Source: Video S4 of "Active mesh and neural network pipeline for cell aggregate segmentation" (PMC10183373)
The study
The authors build a pipeline combining a neural network with deformable 3D surface meshes to segment and track cells in small aggregates. They apply it to six organoids grown from healthy mouse mammary gland in Matrigel and imaged live by dual-view oblique plane (light-sheet) microscopy.

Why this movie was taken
It displays the segmentation of one of the six organoids (Movie 4). It is a 3D rendering of meshes, not raw fluorescence. Solid volumes are nuclei (from SiR-DNA dye); wireframes are cell membranes (from tdTomato). Nuclear meshes were manually corrected and tracked; membrane meshes were fitted automatically from them. Colours appear to tell individual cells apart, but the paper gives no colour key. Motion of the organoid's centroid has been removed; whole-organoid rotation has not. Single panel, no printed clock or scale bar. Organoids were imaged every 11 min for 24 h; the file has 133 frames, presumably one per time point. A nucleus is about 8 µm across.

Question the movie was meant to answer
How do the positions, shapes and number of the segmented cells and nuclei in this organoid behave over the 24 h?

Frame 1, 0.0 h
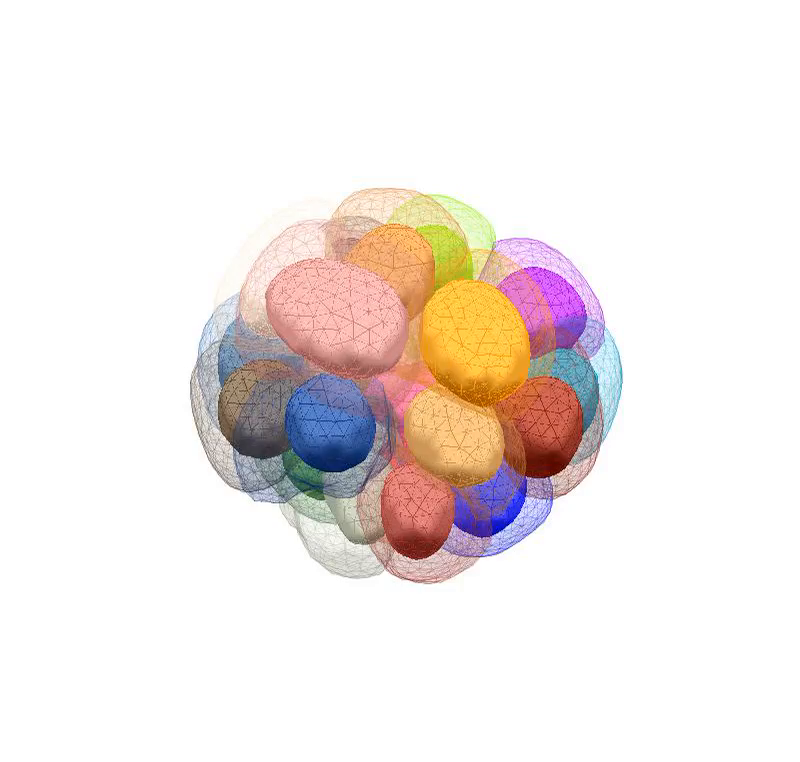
This is a small mammary epithelial organoid, a ball of cells grown from healthy mouse gland in Matrigel. In such cultures, cadherin junctions generally hold the cells together, while integrins on the outer cells grip the laminin-rich matrix and actomyosin sets cell shape and tension. Matrix and growth signals can then drive division, neighbour exchange, lumen formation or rotation of the whole cluster. Following the nuclei (SiR-DNA) and membranes (tdTomato) for 24 h asks which of these behaviours occur, with nuclear number reporting division or loss and nuclear positions reporting movement.

At the start, the organoid is a compact, roughly spherical cluster of about 16 or 17 visible nuclei; others may be hidden behind. The outer cells bulge individually, giving a lobed surface as expected when each cell's cortical tension rounds its free face. Neighbours press closely together, and the rim cells have more cytoplasm outside their nuclei than between them. No lumen can be identified, though overlapping cells could conceal one.

Most nuclei are smooth ovoids, consistent with interphase. One near the viewer is notably large and elongated; it may have replicated its DNA ahead of division, but perspective could exaggerate its size. No paired, condensed chromosome masses mark a division now, although smoothed meshes would hide chromatin texture.

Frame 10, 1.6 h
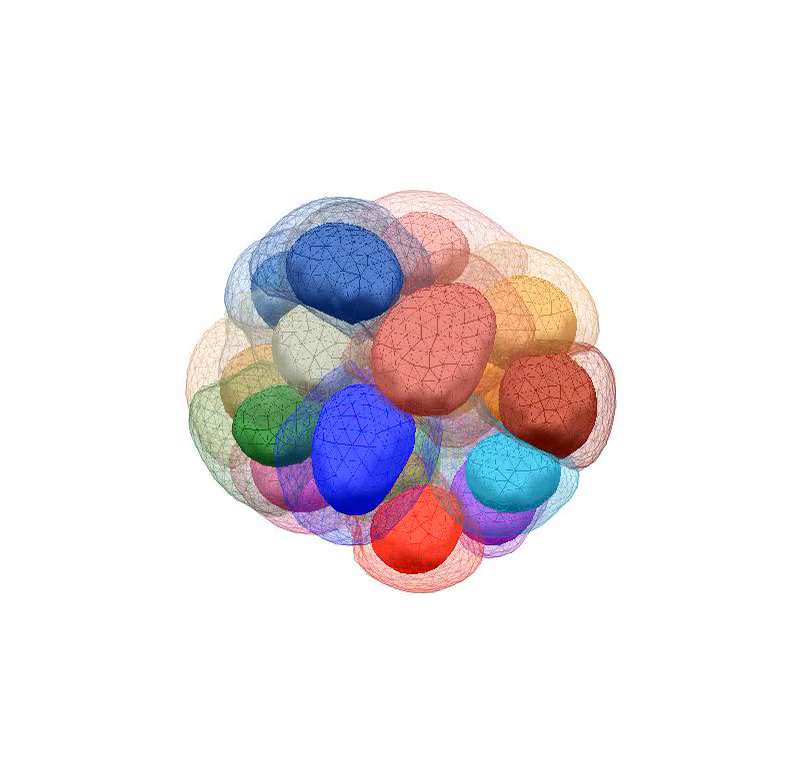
The organoid is rotating as a cohesive body. Cells facing us travel up and over the far side, while cells from underneath come into view. One nucleus climbs from the lower edge to the centre, more than a nuclear diameter in 1.6 h, at a fairly steady pace. Its neighbours move the same way and largely keep their order, so this is mainly collective turning of roughly 50–60°, with little evidence of neighbour exchange.

In human mammary organoids, cells also rotate persistently within alveoli, and blocking E-cadherin stops collective movement in the branches (PMC10903482). Here the drive is probably outer cells crawling on the matrix through integrins and actomyosin, with cadherin junctions coupling their motion, but meshes show no traction, and passive tumbling in the gel remains possible.

The large nucleus noted earlier looks smaller as it turns away, while approaching nuclei look larger, so perspective now explains its size better than DNA replication. I see no division; nuclei leaving view are hidden by rotation, not evidently lost.

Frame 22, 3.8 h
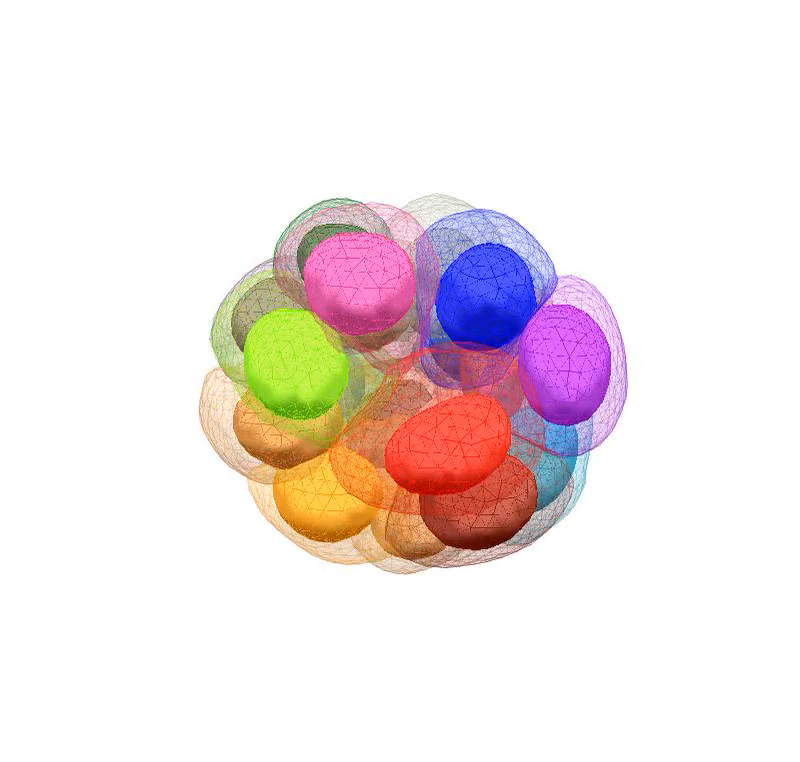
The organoid keeps rotating as a coupled body, so whatever drives the turning has lasted nearly 4 h. The nucleus that had climbed to the centre continues up and sideways and passes over the far side by about 3 h, and the cell that followed it now sits in the upper part of the cluster. Cells along one flank pass over the edge and down the far side while others emerge from underneath. Because the paths are curved, the axis appears oblique to our view. Sustained motion in one sense fits active, coordinated crawling better than random tumbling, though a steady drift of the gel could look similar.

The coupling is not rigid. With whole-cluster turning removed, the cell that passed over first narrows between its neighbours after about 2.7 h and starts to slip beneath one of them, so neighbour exchange has begun on the far side.

Another cell deforms as it rises from the underside. Its nucleus stretches sideways, looks slightly bean-shaped at about 3.5 h, then becomes more oval, while its membrane spreads broadly between its neighbours. Crowding or shifting contacts probably deform it; early mitosis is possible, but I see only one nucleus. I see no division or clear cell loss.

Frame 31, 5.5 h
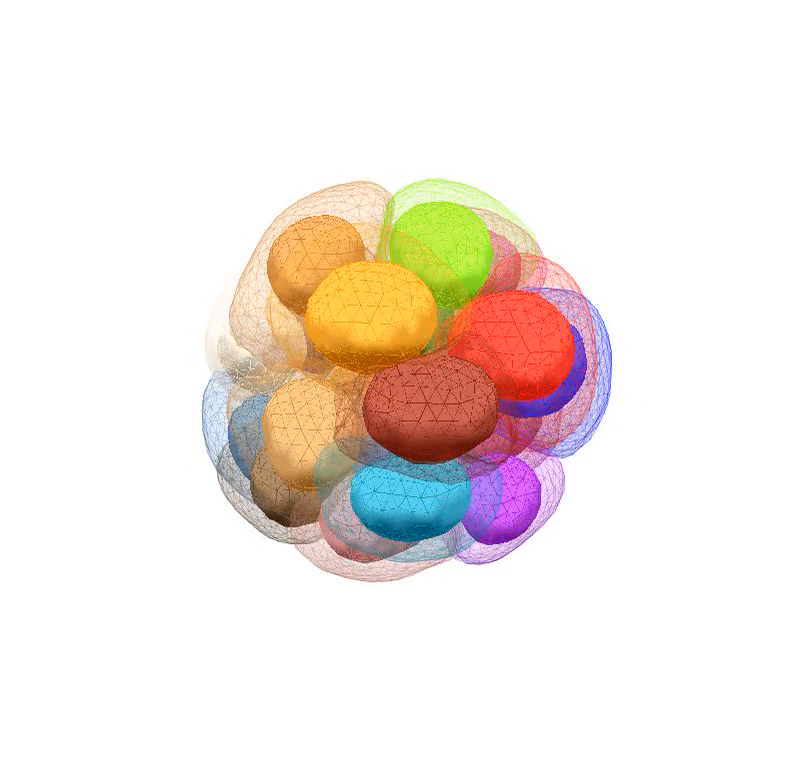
The organoid is still rotating, now with a clear swirl. Cells on one flank rise, those at the top cross over, those on the opposite flank sink, and cells from underneath emerge onto the face toward us. This circulation, combined with a forward roll, fits an oblique axis. One nucleus travels more than 1.5 nuclear diameters in 1.7 h, and the turning runs at about 40° per hour, so whatever propels the cluster, probably matrix crawling by coupled outer cells, has not slackened.

Cells also trade neighbours while they turn. With whole-cluster turning removed, the cell that had begun to slip beneath its neighbour on the far side completes the move: it loses two of its former contacts, squeezes through as a long wedge at about 4.2–4.7 h, and settles between different cells by 5.5 h. Junctions there must be remodelling, although the cluster stays compact.

The deformed cell recovers. Its nucleus is most indented at about 4.0–4.4 h, then becomes a smooth oval by 4.9 h and stays single, so the early mitosis suggested before now looks unlikely. Its broad membrane also looks more compact, and two rising nuclei come close to it where gaps had been, so temporary squeezing by neighbours is plausible, although changing perspective contributes. I see no division or convincing loss.

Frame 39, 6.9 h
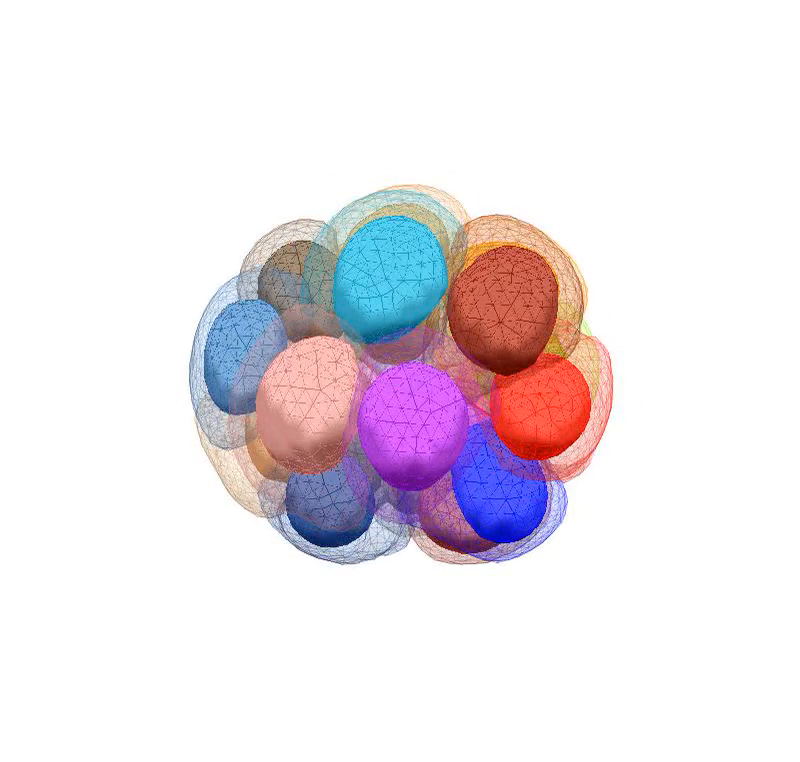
The organoid keeps turning as a coupled body and, if anything, faster, so its drive has now persisted for nearly 7 h. One nucleus rises from the lower edge to the upper part of the cluster, about two nuclear diameters in 1.4 h. Cells facing us also swing around one another by roughly 80–100°, with one flank rising and the other sinking, so the axis remains oblique.

The central cells keep their neighbours through this turn, and two adjacent elongated nuclei swing their long axes together by nearly a right angle. Their reorientation matches the cluster's swirl, so they are probably being carried by it rather than reorienting independently. This near-solid motion is what strong cell–cell coupling would produce, with matrix crawling still the likely but unseen engine.

A gap between the front nuclei opens around 6.7 h, but deeper cells show through it, so it is not evidence of a lumen. Cells crossing the top pass behind as others emerge below; I see no division or clear loss.

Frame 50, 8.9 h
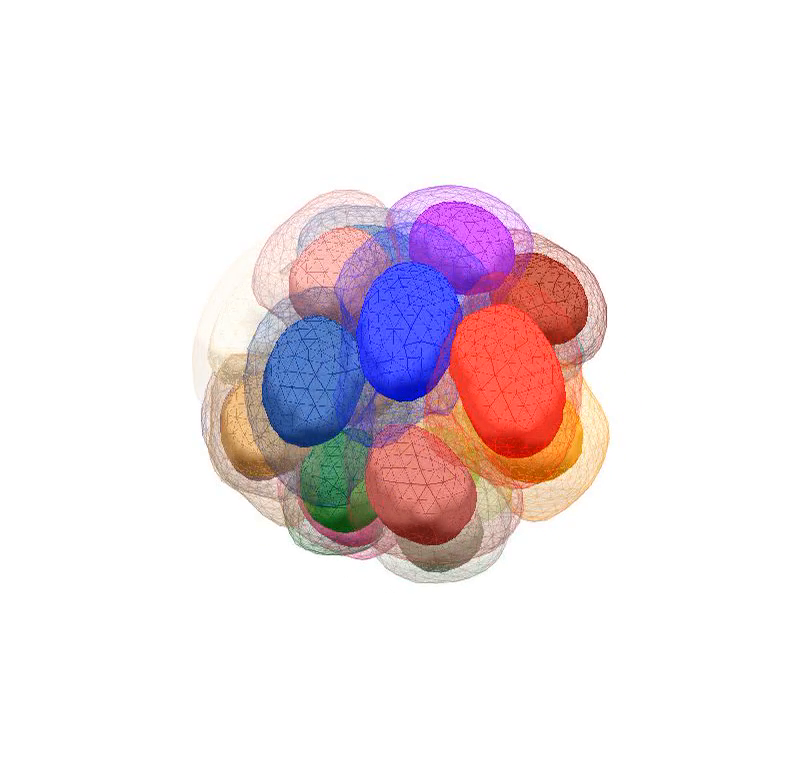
The organoid keeps rolling, but its motion has changed character. It turns at roughly half its earlier pace, about 30° instead of 60° per hour, and the swirl weakens: central cells climb and pass over the top, while some nuclei on both flanks stay near the edge. The rotation axis has therefore probably drifted to lie more nearly across our view, as could happen if traction among the outer cells weakens or shifts its balance.

The cells do not all advance in step. Between about 7.3 and 8.2 h, a central cell moves ahead of the one following it. The follower's nucleus sits low in its cell, and its membrane spans the widening gap with a straight upper edge. From 8.2 h the follower surges upward, its nucleus lengthens along its path and the gap closes. It ends wedged between two flanking cells. This looks like coupled cells stretching and locally repacking, with the junctions probably under tension, though perspective and automatic membrane fitting could exaggerate it. I see no division, clear loss or lumen.

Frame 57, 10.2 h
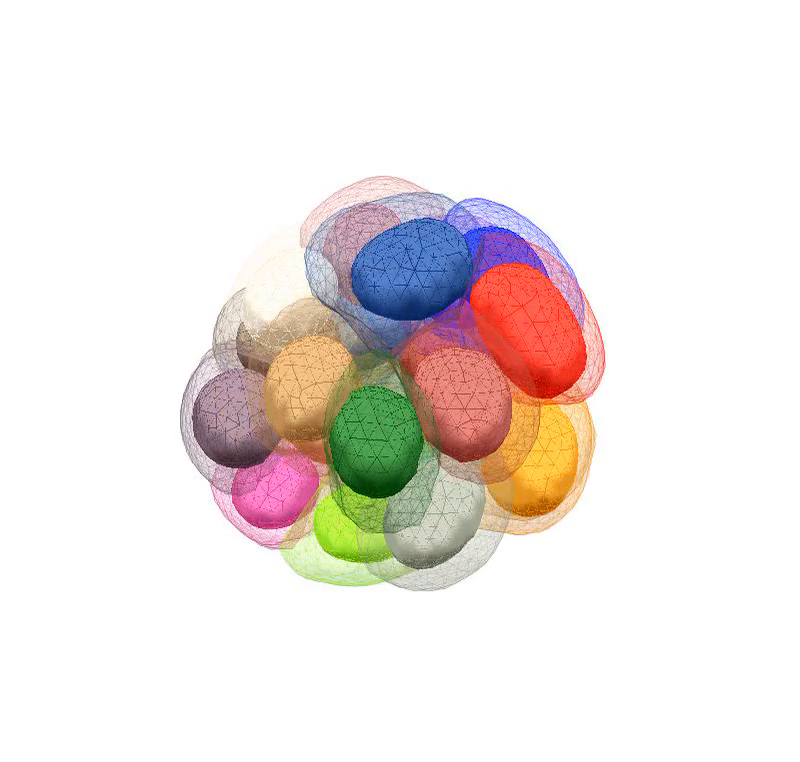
The organoid keeps rolling without a pause, but its axis has tilted again: central cells now climb obliquely toward one upper flank and pass behind, and fresh cells emerge along the lower and opposite edges. One flank cell barely shifts, so it probably lies near the rotation pole.

The advance is again staggered. The leading cell moves from the start, while a follower low in the cluster hardly moves until about 9.5 h. A gap opens among the front cells at about 9.3–9.8 h, showing deeper membranes, so it is not evidently a lumen. The follower then rises, and its membrane extends between two neighbours and fills the gap by 10.2 h. Junctional pulling could produce this stretch-and-catch-up repacking.

Two nuclei turn broadside in sequence as they near the top, while a third tilts slightly the opposite way. Foreshortening of nuclei flattened along the surface could explain both, and may have contributed to the reorientation reported at 6.9 h. I see no division or clear loss.

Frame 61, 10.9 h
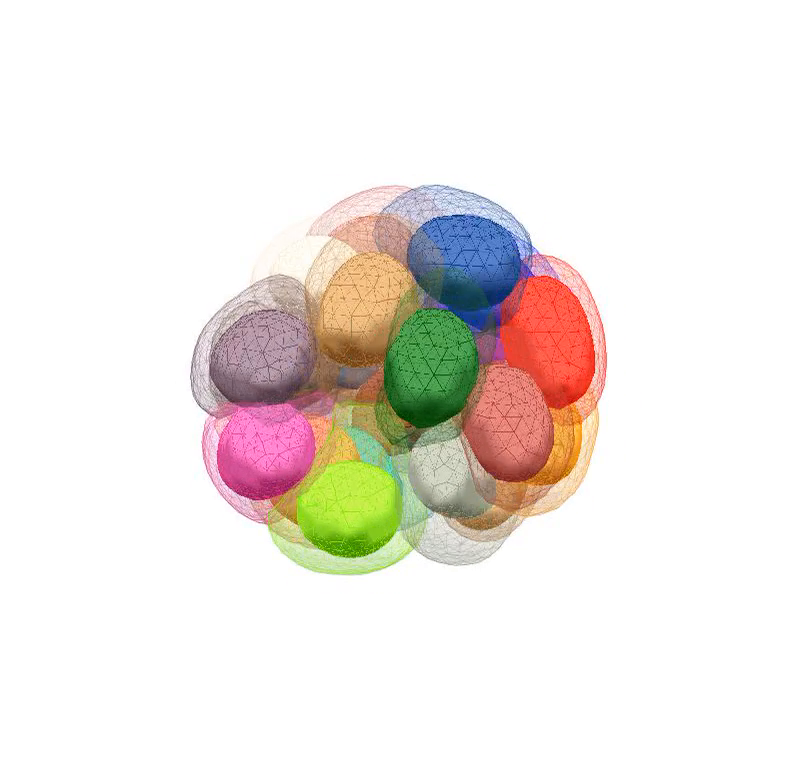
The organoid keeps turning, and the swirl that had faded by 8.9 h has partly returned. Cells on one flank rise, those at the top slide sideways, and two on the opposite flank edge downward, while central nuclei climb obliquely by nearly one nuclear diameter. The rotation axis has probably tilted back toward us, so the drive persists but its direction wanders, as could happen if traction shifts among outer cells in a cluster with no fixed axis.

The follower that filled the front gap by 10.2 h now advances with its leading neighbour. The cell emerging below them barely shifts, so a new gap opens from about 10.7 h, bordered by a drawn-out, pointed edge of that lagging cell's membrane. Deeper cells show through, so this is not evidently a lumen. Junctional pulling may stretch the laggard, though membrane fitting could sharpen the point. Another lower cell rises and partly slips behind its neighbour, suggesting local repacking or simply depth overlap. I see no division or clear loss.

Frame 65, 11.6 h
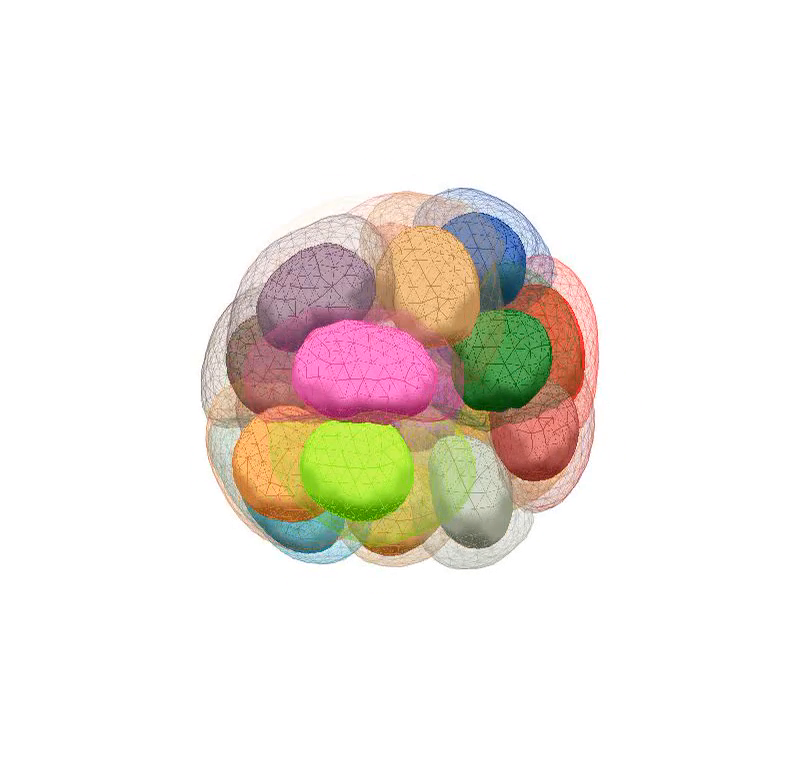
The organoid keeps turning, and its axis has shifted again: cells now sweep across the face toward one flank, where the leading cells pass behind, while others emerge on the opposite side and underneath. The cell at the trailing lower edge barely moves, so it either lies near the rotation pole or is still lagging.

The front gap closes because a flank cell moves in, slowly at first and fastest after 11.5 h, covering more than one nuclear diameter. It slots between the laggard and the upper cells, while the laggard's pointed membrane becomes broad and rounded. A deep nucleus shows through the gap beforehand, arguing against a lumen there. The unequal movement suggests local repacking on top of rotation, probably as coupled cells fill spaces opened by their neighbours.

The incoming nucleus becomes about one and a half times as long as wide. It may be squeezed, or simply turning broadside; its large size could also reflect preparation for division, but it remains single. I see no division or clear loss.

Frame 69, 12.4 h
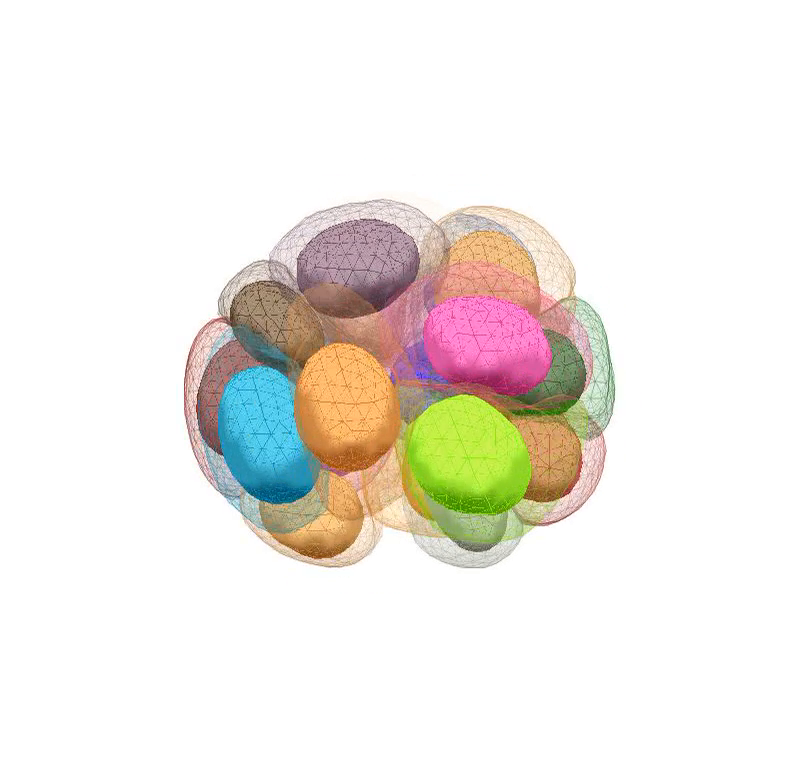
The organoid keeps turning, and the full swirl is back. Cells cross the face toward one flank, those along the bottom edge slip the opposite way, and one from underneath climbs the trailing flank. The rotation pole has probably moved toward the lower front.

The former laggard now advances almost a full nuclear diameter beside the elongated cell that slotted in above it, speeding up after 12.2 h. It was therefore probably lagging at 11.6 h rather than fixed at the pole. The next cell back hardly moves sideways at first, then rises, and a gap opens between it and the leading pair. A deep nucleus shows through it, so again this is not evidently a lumen. The delay has passed to another cell, as expected if neighbours pull one another along unevenly through junctions.

The elongated nucleus sits toward the leading side of its cell and shortens slightly, probably from turning or easing of compression; it remains single, so division gains no support. The outline widens with a notch below, suggesting looser packing or just a new view. I see no clear loss.

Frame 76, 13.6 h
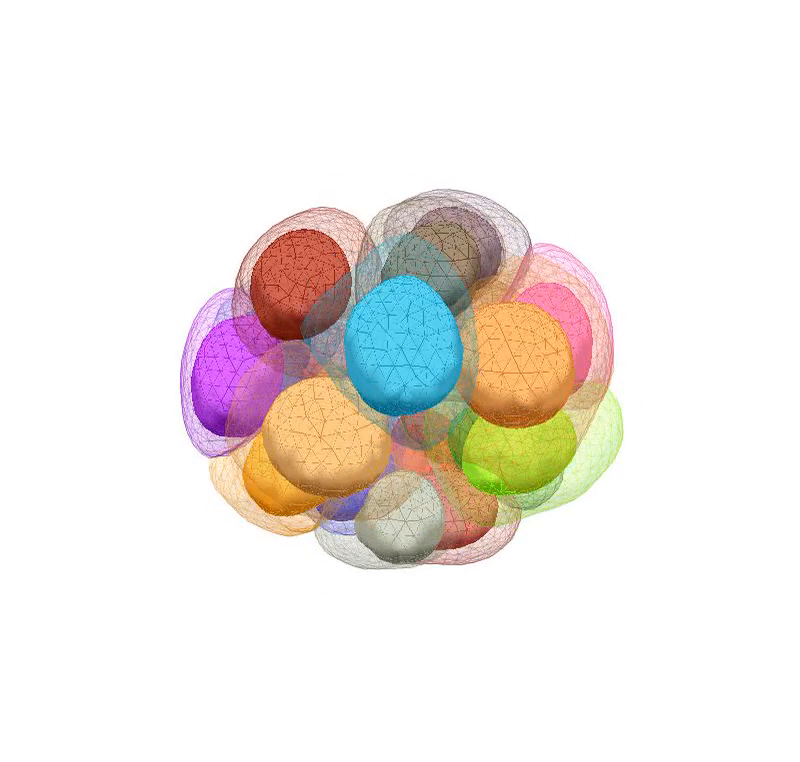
The organoid is still rotating with the same swirl: cells rise on one flank, cross the top, and slip back along the bottom, so the axis has been steadier than in earlier intervals. Two front cells cross the face side by side by about one and a half nuclear diameters, while another nucleus comes up on the rising flank.

The delay has changed hands again. The follower that lagged at 12.4 h surges until about 13.1 h, closes the front gap, then slows near the far flank. The cell it was chasing barely moves, and the follower's membrane comes to lie over it. That cell's nucleus turns from upright at 12.7 h to crosswise by 13.3 h, probably rolled near the rotation pole or squeezed by its neighbour. Local repacking is likely, though depth overlap contributes.

The line across this nucleus at 13.3 h is the overlying membrane's edge, not cleavage. A new gap below centre shows deeper nuclei, so it is not evidently a lumen. I see no division or clear loss.

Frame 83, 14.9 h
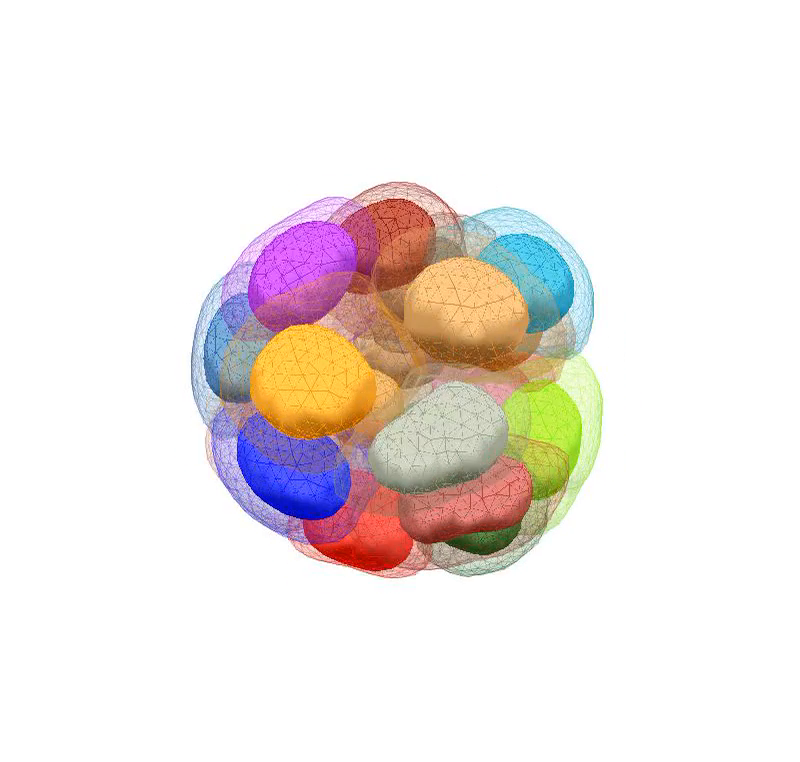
The organoid keeps turning, but its axis shifts again partway through. Until about 14.2 h the swirl continues, with cells at the bottom edging back toward the rising flank; then they reverse and join an oblique climb toward the opposite upper flank. A redistribution of traction among the outer cells could cause this.

The advance again comes as a relay. The central front nucleus moves modestly at first, then surges after 14.2 h, swinging from upright to crosswise and covering about one and a half nuclear diameters overall. The cell below then rises into the space behind it. That follower's nucleus is compact at 14.2 h, drawn to a point against its neighbour at a single time point, 14.5 h, and long and indented by 14.7 h. Squeezing through a tight space probably contributes, although turning broadside would also lengthen it, and the one-frame point may be a mesh artefact. It remains single, so division is not shown.

Neighbours also change on the hidden side. With whole-cluster turning removed, two outer cells that had been kept apart there meet by about 14.4 h, while the two cells that had been touching between them separate: a neighbour exchange that rigid turning cannot produce.

The central gap reveals deeper nuclei, so it is not evidently a lumen. I see no clear loss.

